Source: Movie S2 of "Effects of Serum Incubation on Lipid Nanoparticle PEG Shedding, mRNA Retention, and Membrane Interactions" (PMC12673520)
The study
The authors image single mRNA-loaded LNPs by fluorescence microscopy to test how prior contact with serum affects the particles and their interaction with an anionic supported lipid bilayer, a simple cell-free mimic of the late endosomal membrane. No cells are present.

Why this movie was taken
It compares two LNP preparations after tethering to the bilayer by NeutrAvidin-biotin links and rinsing, at pH 7.4 and room temperature. Left panel: pristine LNPs, incubated in buffer only. Right panel: LNPs preincubated for 3 h in 10% fetal bovine serum. Green is Rhod-DOPE, a rhodamine-labelled lipid built into the LNPs; each spot is read as an LNP. The bilayer lies on nanoporous silica on the floor of a microfluidic channel and is not shown in this channel. TIRF imaging; the printed clock runs from 0 to 142.8 s over 35 frames, about 4.2 s apart. Scale bar 10 µm. The panels are separate samples, with broadly comparable particle coverage.

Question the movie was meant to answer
How do tethered LNPs behave on the bilayer over time, and does serum preincubation make any difference?

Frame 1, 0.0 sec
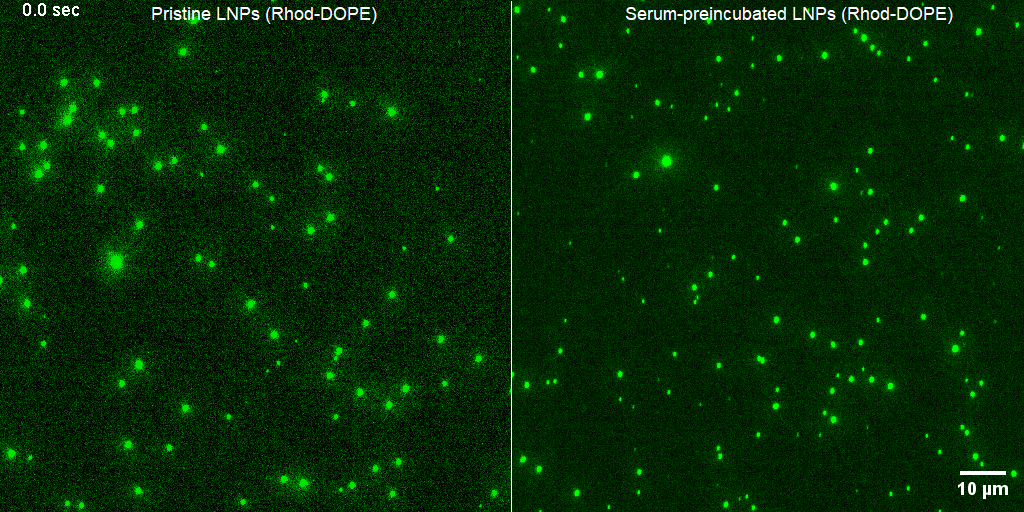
Lipid nanoparticles (LNPs) carry mRNA in a lipid core that typically contains ionizable lipid and cholesterol, under a PEG-lipid-bearing surface. In cells, endosomal acidification charges the ionizable lipid, which can then engage anionic endosomal lipids and help release the mRNA. Here the bilayer stands in for that membrane, but at pH 7.4 most ionizable lipid is probably near neutral, so the NeutrAvidin-biotin links should do most of the holding. If those links anchor to lipids in a fluid bilayer, a particle can drift sideways while staying bound, more slowly the more tethers or other contacts it has. Serum can coat LNPs with proteins and strip or exchange surface lipids, which could change those contacts. The movie therefore tests whether tethered particles move, and whether serum alters this.

At the start, both preparations sit on the membrane as separate Rhod-DOPE spots, with no obvious spread of the dye into the bilayer around them, so most particles appear to keep their labelled lipid. Brightness varies widely, probably reflecting particle size, label content and a few clusters. Pristine spots look broader and more haloed, but differing display contrast or focus could explain that. One frame cannot reveal mobility.

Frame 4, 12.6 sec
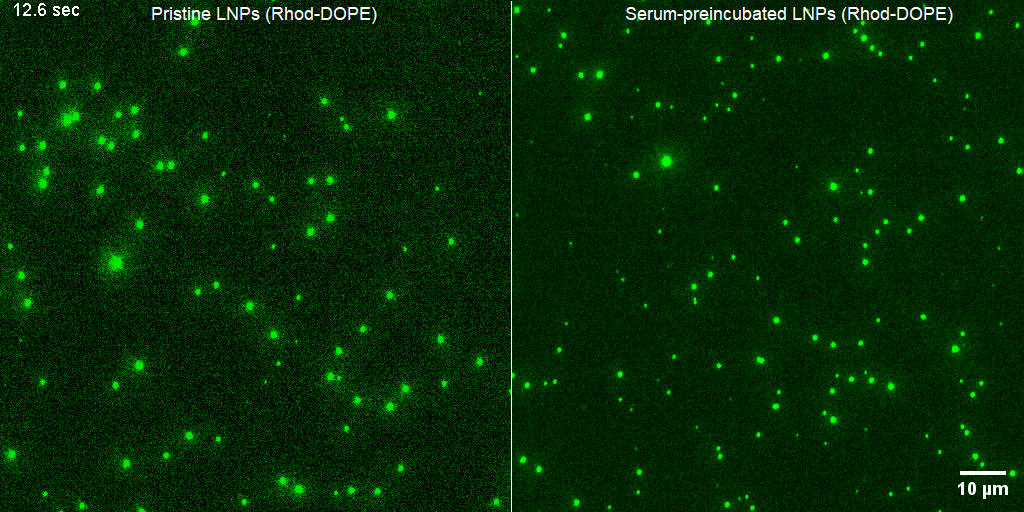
Many pristine LNPs slide along the membrane while staying bound: over 12.6 s about a third shift by more than a micrometre and one bright particle by about 11 µm, in steps that can be followed with its fluorescence kept. This fits tethers attached to lipids in a fluid bilayer, which carry the particle as they move. Other pristine LNPs, including the brightest, barely move, so stage drift cannot explain the motion. The fixed ones probably have more tethers, or catch on defects in the membrane or silica.

The larger displacements mostly share one direction, where pure diffusion would scatter. Residual flow in the channel is probably pushing mobile particles, on top of random motion.

Serum-preincubated LNPs nearly all hold position, but not quite all: two slide about 2 µm, and one at the field edge about 5 µm, the same way as the pristine drift. Serum may have added membrane contacts, through adsorbed proteins or altered surface lipids, but weaker flow in this separate sample could also contribute. Neither preparation shows Rhod-DOPE spreading into the bilayer, so there is no sign of fusion.

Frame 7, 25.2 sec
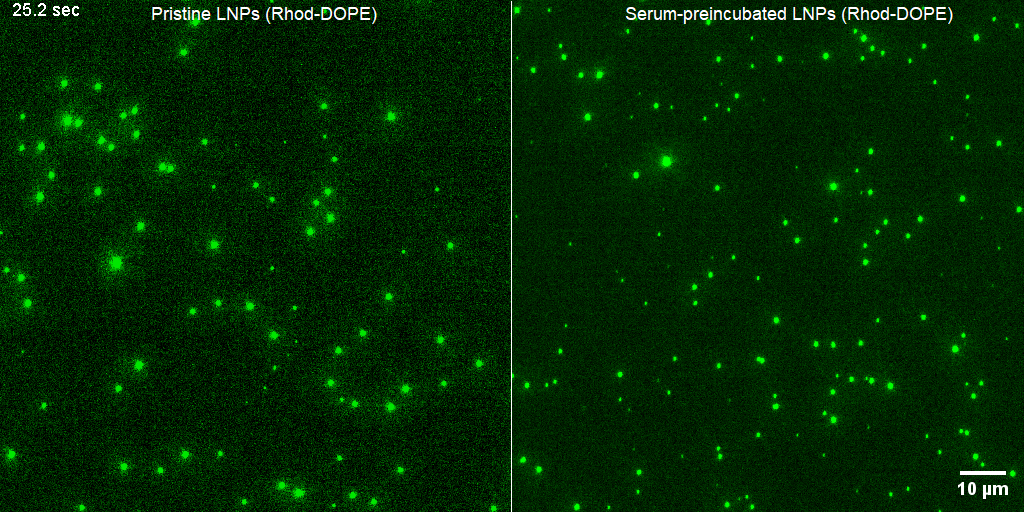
Residual flow still appears to drag the mobile pristine LNPs over the membrane, while their links to it hold. One bright particle advances about 10 µm in near-equal steps, roughly 0.8 µm/s, with its Rhod-DOPE signal kept. Others advance about 4–7 µm in the same general direction, with small sideways deviations that fit added diffusion. Steady progress argues for a sustained push, opposed by drag on lipid anchors moving through a fluid bilayer, as in flow experiments with other bilayer-linked nanoparticles, where linker friction rather than particle size sets the mobility (PMC5036154). Bright and dim particles both travel, and both stay fixed, which fits that reading. Several pristine LNPs remain fixed beside moving ones.

Most serum-preincubated LNPs still barely move, but a few slide about 2–3 µm, and the one at the field edge covers about 8 µm at 0.65 µm/s, close to the pristine traveller. Their shifts tend the same way as the pristine drift, hinting that this sample also feels flow and making stronger membrane attachment more plausible, although flow speeds may differ. Rhod-DOPE still does not spread visibly into either bilayer.

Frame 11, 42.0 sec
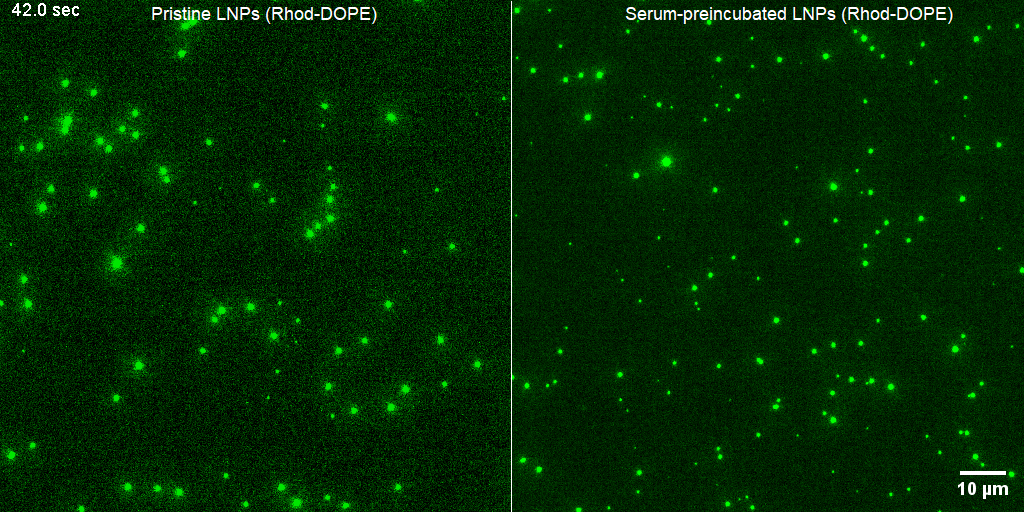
Flow keeps dragging the mobile pristine LNPs without breaking their hold on the membrane. The bright traveller covers another ~14 µm at about 0.85 µm/s, in steps of roughly 3–4 µm, and others advance about 5–9 µm with sideways deviations. Its similar speed over two intervals suggests a steady push balanced by drag from its membrane links, whereas its fixed neighbours probably have more links or sit on defects.

Close approaches do not show LNPs fusing. In the crowded upstream group, a mobile particle merges optically with a bright fixed one and begins to emerge on its downstream side by 42.0 s. The traveller ends 2–3 µm from a slower particle, still distinct.

Most serum-preincubated LNPs stay fixed, but three slide clearly: one about 5 µm, slowing beside a stationary particle, one about 9 µm at 0.55 µm/s, and the one at the field edge about 13 µm, near the pristine traveller's speed. Flow therefore acts here too, so serum probably reduces the mobile fraction rather than abolishing mobility. Rhod-DOPE still stays in discrete spots.

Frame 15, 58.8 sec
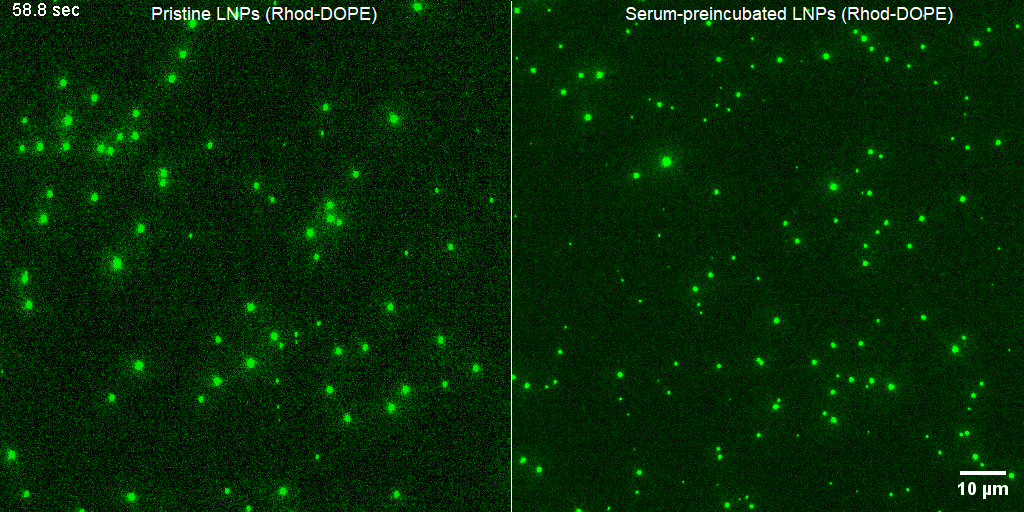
Residual flow is still dragging the mobile pristine LNPs across the membrane, now at clearly different speeds. The bright traveller covers another ~15 µm (about 0.9 µm/s) in uneven steps and seems to overtake its slower companion, which moves about 4 µm, without fusing. Another pristine LNP enters from upstream and advances about 14 µm per frame, over 3 µm/s, while many neighbours hardly move. This spread probably reflects different numbers of membrane links; the fastest may be barely held or partly in solution. Some mobile particles have left downstream.

One bright pristine LNP appears between frames with no obvious upstream track, then advances only ~3 µm. It may have landed from leftover suspension, or been fast-moving and caught.

Serum-preincubated LNPs remain mostly fixed, but one slides about 3 µm and another seems to travel ~12 µm (0.7 µm/s), passing a stationary neighbour without sticking. That supports a smaller mobile fraction under a similar push. Rhod-DOPE still stays in discrete spots, so there is no sign of fusion with the bilayer.

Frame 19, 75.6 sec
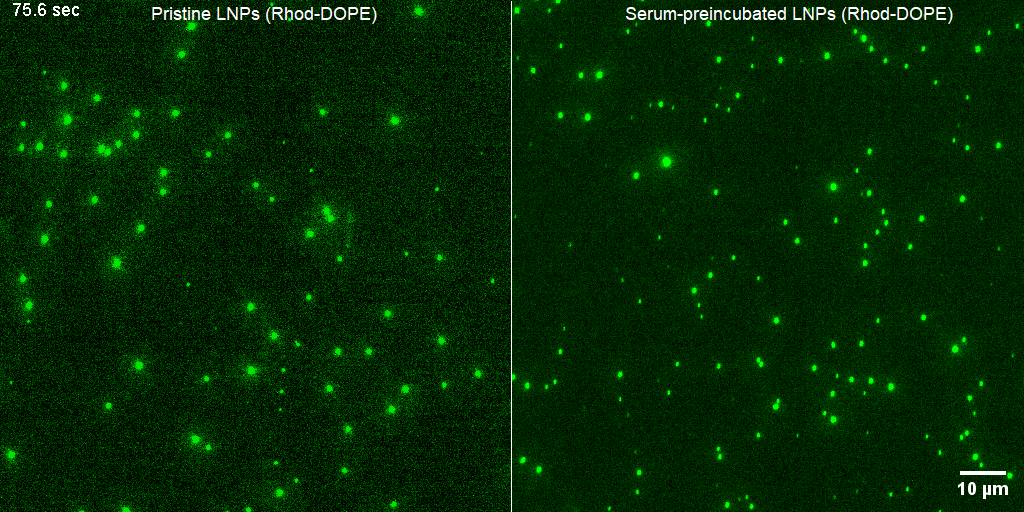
Flow now exposes how differently the pristine LNPs grip the membrane. The fast particle keeps travelling at about 3.7 µm/s, covering some 60 µm in nearly equal steps and staying sharp in TIRF. Free particles would probably wander out of the evanescent field, so it is more likely weakly bound than loose in solution. Another LNP slides in from upstream at about 1.6 µm/s, while the bright traveller continues at about 0.8 µm/s. This spread fits different numbers of lipid-anchored links, each adding drag, as shown for tethered vesicles under flow (PMC8517973). A faint streak along the drift direction, seen only at 75.6 s, may be an unbound LNP swept past during the exposure.

Contact still does not cause fusion: the traveller catches an LNP that had been sliding just ahead of it, overlaps it at 67.2 s, then separates, and the fast LNP passes a fixed one without sticking. The slower particle it overtook before is left behind, advancing only about 9 µm.

Among the mostly fixed serum-preincubated LNPs, one moves about 5 µm and another probably 12 µm. Both bilayers remain free of visible Rhod-DOPE spread.

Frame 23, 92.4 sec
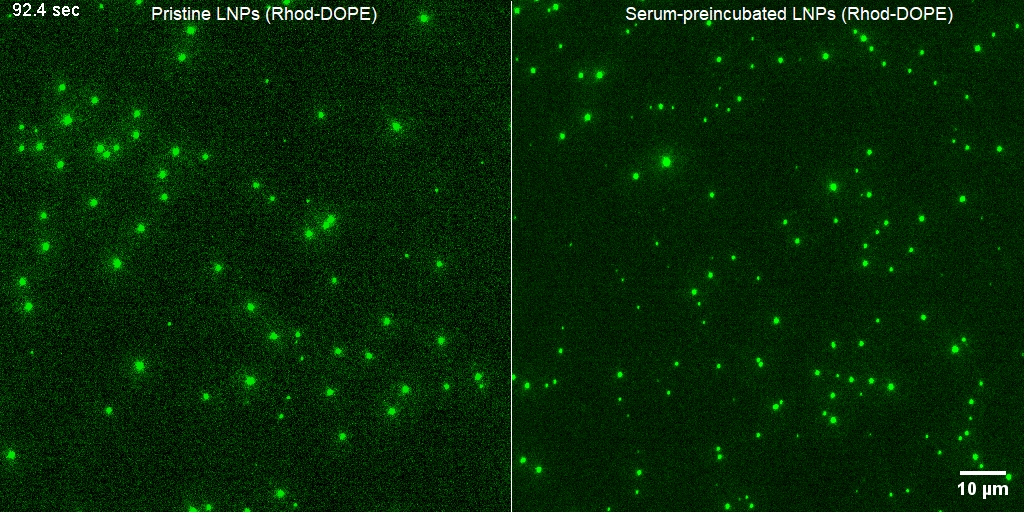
Mobile pristine LNPs keep sliding under the apparent flow, but the grip of some on the membrane now looks changeable. In a crowded line of dim particles, one LNP barely moves until 79.8 s, then proceeds at roughly 0.75 µm/s. Losing a tether or escaping a membrane defect could release a slow particle this way, so I should not treat each LNP's drag as fixed, although neighbours this close make its identity only probable. The bright traveller and the LNP it touched at 67.2 s advance about 15 and 13 µm side by side, so their contact neither joined nor stopped them, while the slower one overtaken earlier moves only about 4 µm. The particle that entered at 1.6 µm/s keeps that pace, covering about 28 µm, while many neighbours stay put.

Contact still does not mean fusion: in one close pair, a slow LNP overlaps its fixed neighbour at 84.0 s and then resolves on its downstream side.

Most serum-preincubated LNPs remain fixed; one moves about 4 µm past a stationary neighbour and another probably 12 µm. This again favours a smaller mobile fraction. No Rhod-DOPE spreads visibly into either bilayer.

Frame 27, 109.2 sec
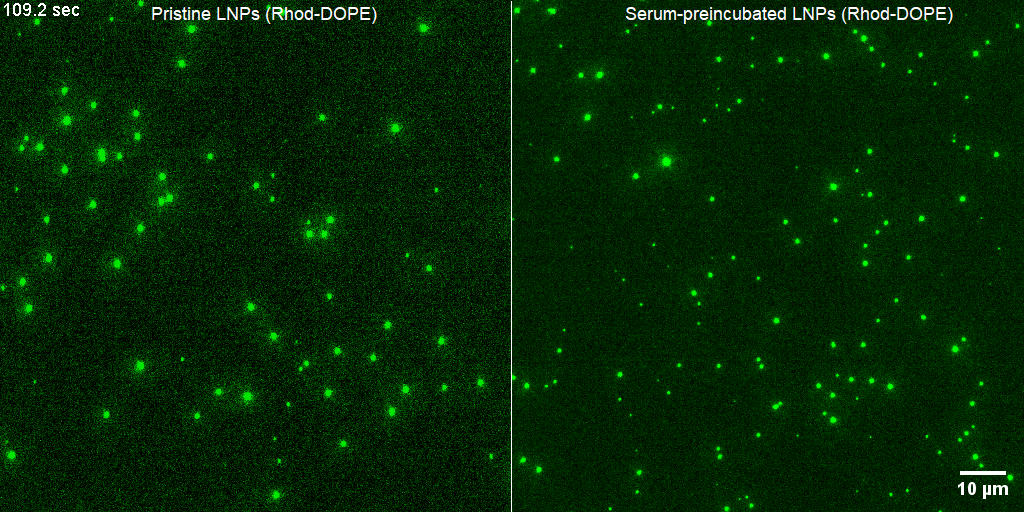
Mobile pristine LNPs remain in sliding contact with the membrane, and their hold on it again looks changeable. A dim LNP, not the one released near 79.8 s, advances about 3 µm per frame until 105.0 s, then nearly stops by 109.2 s. A defect or added link may have caught it, though one short interval cannot show how firmly. A bright LNP creeps about 3 µm while another glides past it at about 1.6 µm/s, covering some 26 µm with its Rhod-DOPE retained. The earlier traveller and the LNP beside it appear to have left downstream.

Close contact still need not mean fusion: one pristine LNP overlaps a fixed neighbour at 100.8 s, then resolves beyond it, and another touching pair separates by about 3 µm. A pair in the crowded upstream group stays overlapped but elongated, so two adjacent particles remain likelier than a merger.

Most serum-preincubated LNPs stay fixed; one creeps about 5 µm (0.3 µm/s), another probably 6–7 µm. Rhod-DOPE still does not spread into either bilayer.

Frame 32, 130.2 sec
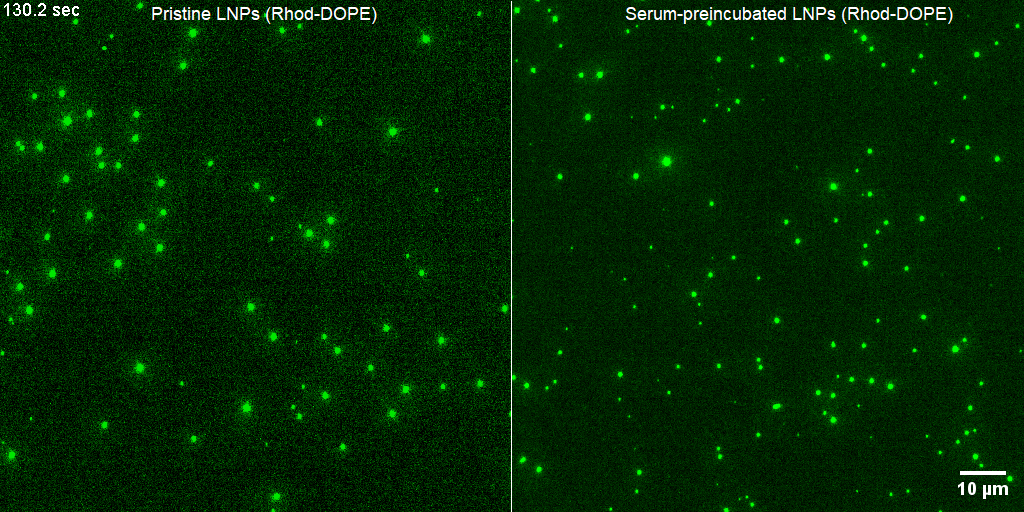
The pristine pair that touched in the crowded upstream group has now resolved into two LNPs about 3 µm apart, supporting adjacency over the merger I doubted. A second touching pair also parts. One member advances about 10 µm (0.5 µm/s) past a fixed LNP, while the other moves only 2–3 µm. Close contact therefore still does not lock particles together, and neighbours under the same flow slide differently, as expected if their membrane links differ.

The dim LNP that had nearly stopped is moving again, advancing about 5 µm in 21 s, more slowly than before. Its arrest was therefore brief, which fits a passing catch on a defect or a link that gives way better than lasting capture.

The fast glider, probably the one I followed earlier, keeps about 1.6–1.7 µm/s past a slow neighbour, then leaves by about 126.0 s. Fresh mobile LNPs enter from upstream at about 0.8 µm/s and, near the field edge, about 1.3 µm/s, so drift persists late in the movie.

Most serum-preincubated LNPs remain fixed, but one creeps about 4 µm and a dim one probably slides 11 µm (0.5 µm/s). This again suggests fewer mobile particles rather than none. Rhod-DOPE remains in discrete spots in both samples.

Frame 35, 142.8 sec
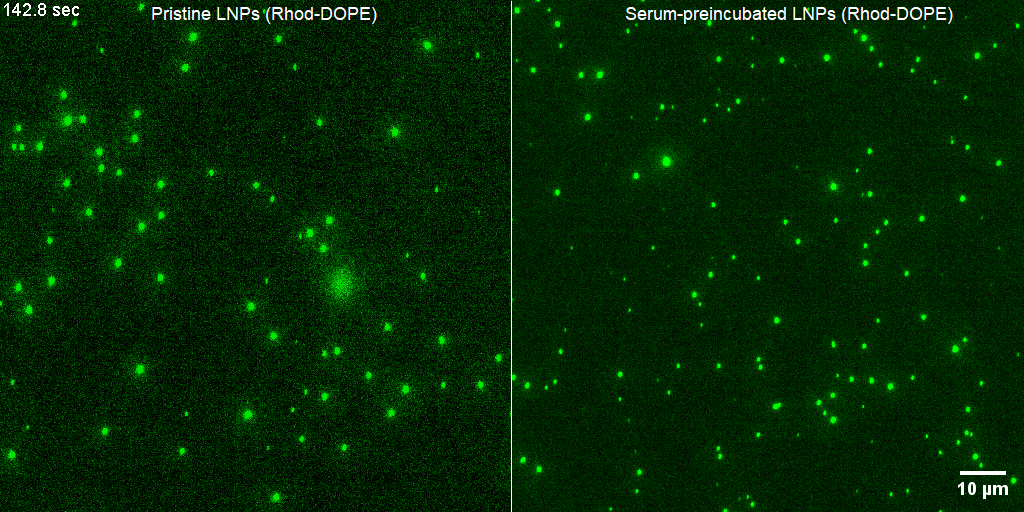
A diffuse Rhod-DOPE patch appears among the pristine LNPs at 142.8 s, about 5 by 7 µm at half its peak and drawn out along the drift direction. It could be an LNP that arrived and spilled labelled lipid into the bilayer, since a fluid membrane can spread dye that far within one 4.2 s frame interval. However, no particle sat there at 138.6 s, the patch holds roughly five times the displayed signal of a typical fixed LNP, and pH 7.4 does not favour fusion: in a similar assay virtually no untethered LNPs even bound near this pH (PMC9798854). A large aggregate carried past above the focal plane is therefore likelier, but the movie ends before spreading or departure could decide.

Elsewhere, pristine LNPs keep sliding under apparent flow. One moves steadily at about 0.5 µm/s, while another nearly stops beside a neighbour after steps of about 2, 1 and 0.3 µm, consistent with capture. A dim LNP touches a slower particle, then separates.

Serum-preincubated LNPs remain almost all fixed, with one creeping about 3.5 µm and a dim one sliding about 6 µm. Across the movie, serum preincubation thus goes with fewer mobile particles, probably through stronger membrane contacts, though unequal flow cannot be excluded.

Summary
LNPs tethered by NeutrAvidin-biotin can stay bound yet move, probably because their links are carried by lipids in a fluid bilayer. At 0 s both preparations sat as discrete Rhod-DOPE spots. By 12.6 s many pristine LNPs were sliding in one shared direction, so residual flow probably pushed them while their membrane links resisted. Flow-driven sliding limited by linker friction is known from other bilayer-linked particles (PMC5036154, PMC8517973).

Pristine speeds formed a continuum. Some particles held still throughout, some crept at about 0.2 µm/s, many slid at 0.5–1.7 µm/s, and one travelled at about 3.7 µm/s around 50–76 s. Particles left downstream and others entered upstream, so drift continued late. Overlapping particles often separated again, including the pair resolved by 130.2 s, with no clear merger.

Most serum-preincubated LNPs stayed in place, while a minority crept or slid the same way; one crossed about 70 µm at 0.6 µm/s between 21 and 142.8 s. Neither bilayer showed clear Rhod-DOPE spread; the diffuse pristine patch at 142.8 s remains unexplained.

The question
The movie answers partly. It shows that tethered pristine LNPs are widely mobile while serum-preincubated LNPs are mostly fixed: in each interval between notes about 25–40% of pristine LNPs but 4–10% of serum-preincubated ones moved more than 1 µm, and at 142.8 s about 20% and 70% of the starting positions were still occupied. Serum preincubation therefore accompanies a smaller mobile fraction, but does not abolish movement, and some serum-preincubated LNPs slid at ordinary pristine speeds.

The cause is not settled. Adsorbed proteins or altered surface lipids could strengthen membrane contact, but neither is visible, flow was not measured in either panel, and tether number may differ. Free biotin in serum should, if anything, block NeutrAvidin and leave fewer tethers, so extra contacts of another kind seem likelier than extra tethers. One field per condition gives no replication. At pH 7.4, the movie cannot tell us about fusion in acidified endosomes.

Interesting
1. Individual pristine LNPs may change their grip: one dim particle paused and then moved off after 79.8 s, and a different one nearly stopped at 105.0–109.2 s, then resumed more slowly. Tethers may form and break, or defects may trap particles briefly. The speed changes are fairly secure; identity in crowded places and cause are not. Vary biotin density and flow, and track at higher frame rate.

2. The brightest pristine LNP dims steadily between 0 and 142.8 s while staying in place, to a little under half its displayed signal, while most slow or fixed neighbours keep about 95%. Uniform bleaching is therefore unlikely. It could be losing labelled lipid to the bilayer without fusing, or shedding clustered particles. Confidence is fairly high for dimming, low for lipid loss, because its core is saturated on display. Measure unsaturated intensities with a separately labelled mRNA.

3. The diffuse patch at 142.8 s could be dye spilled by a fusing LNP or, more likely, an out-of-focus aggregate: it is large, elongated along the drift, and resembles brief patches seen while LNPs flow past in the study's binding movie. Confidence in the aggregate is moderate to low. Longer, faster recording would show a spreading, fading disc for lipid transfer or departure for an aggregate.

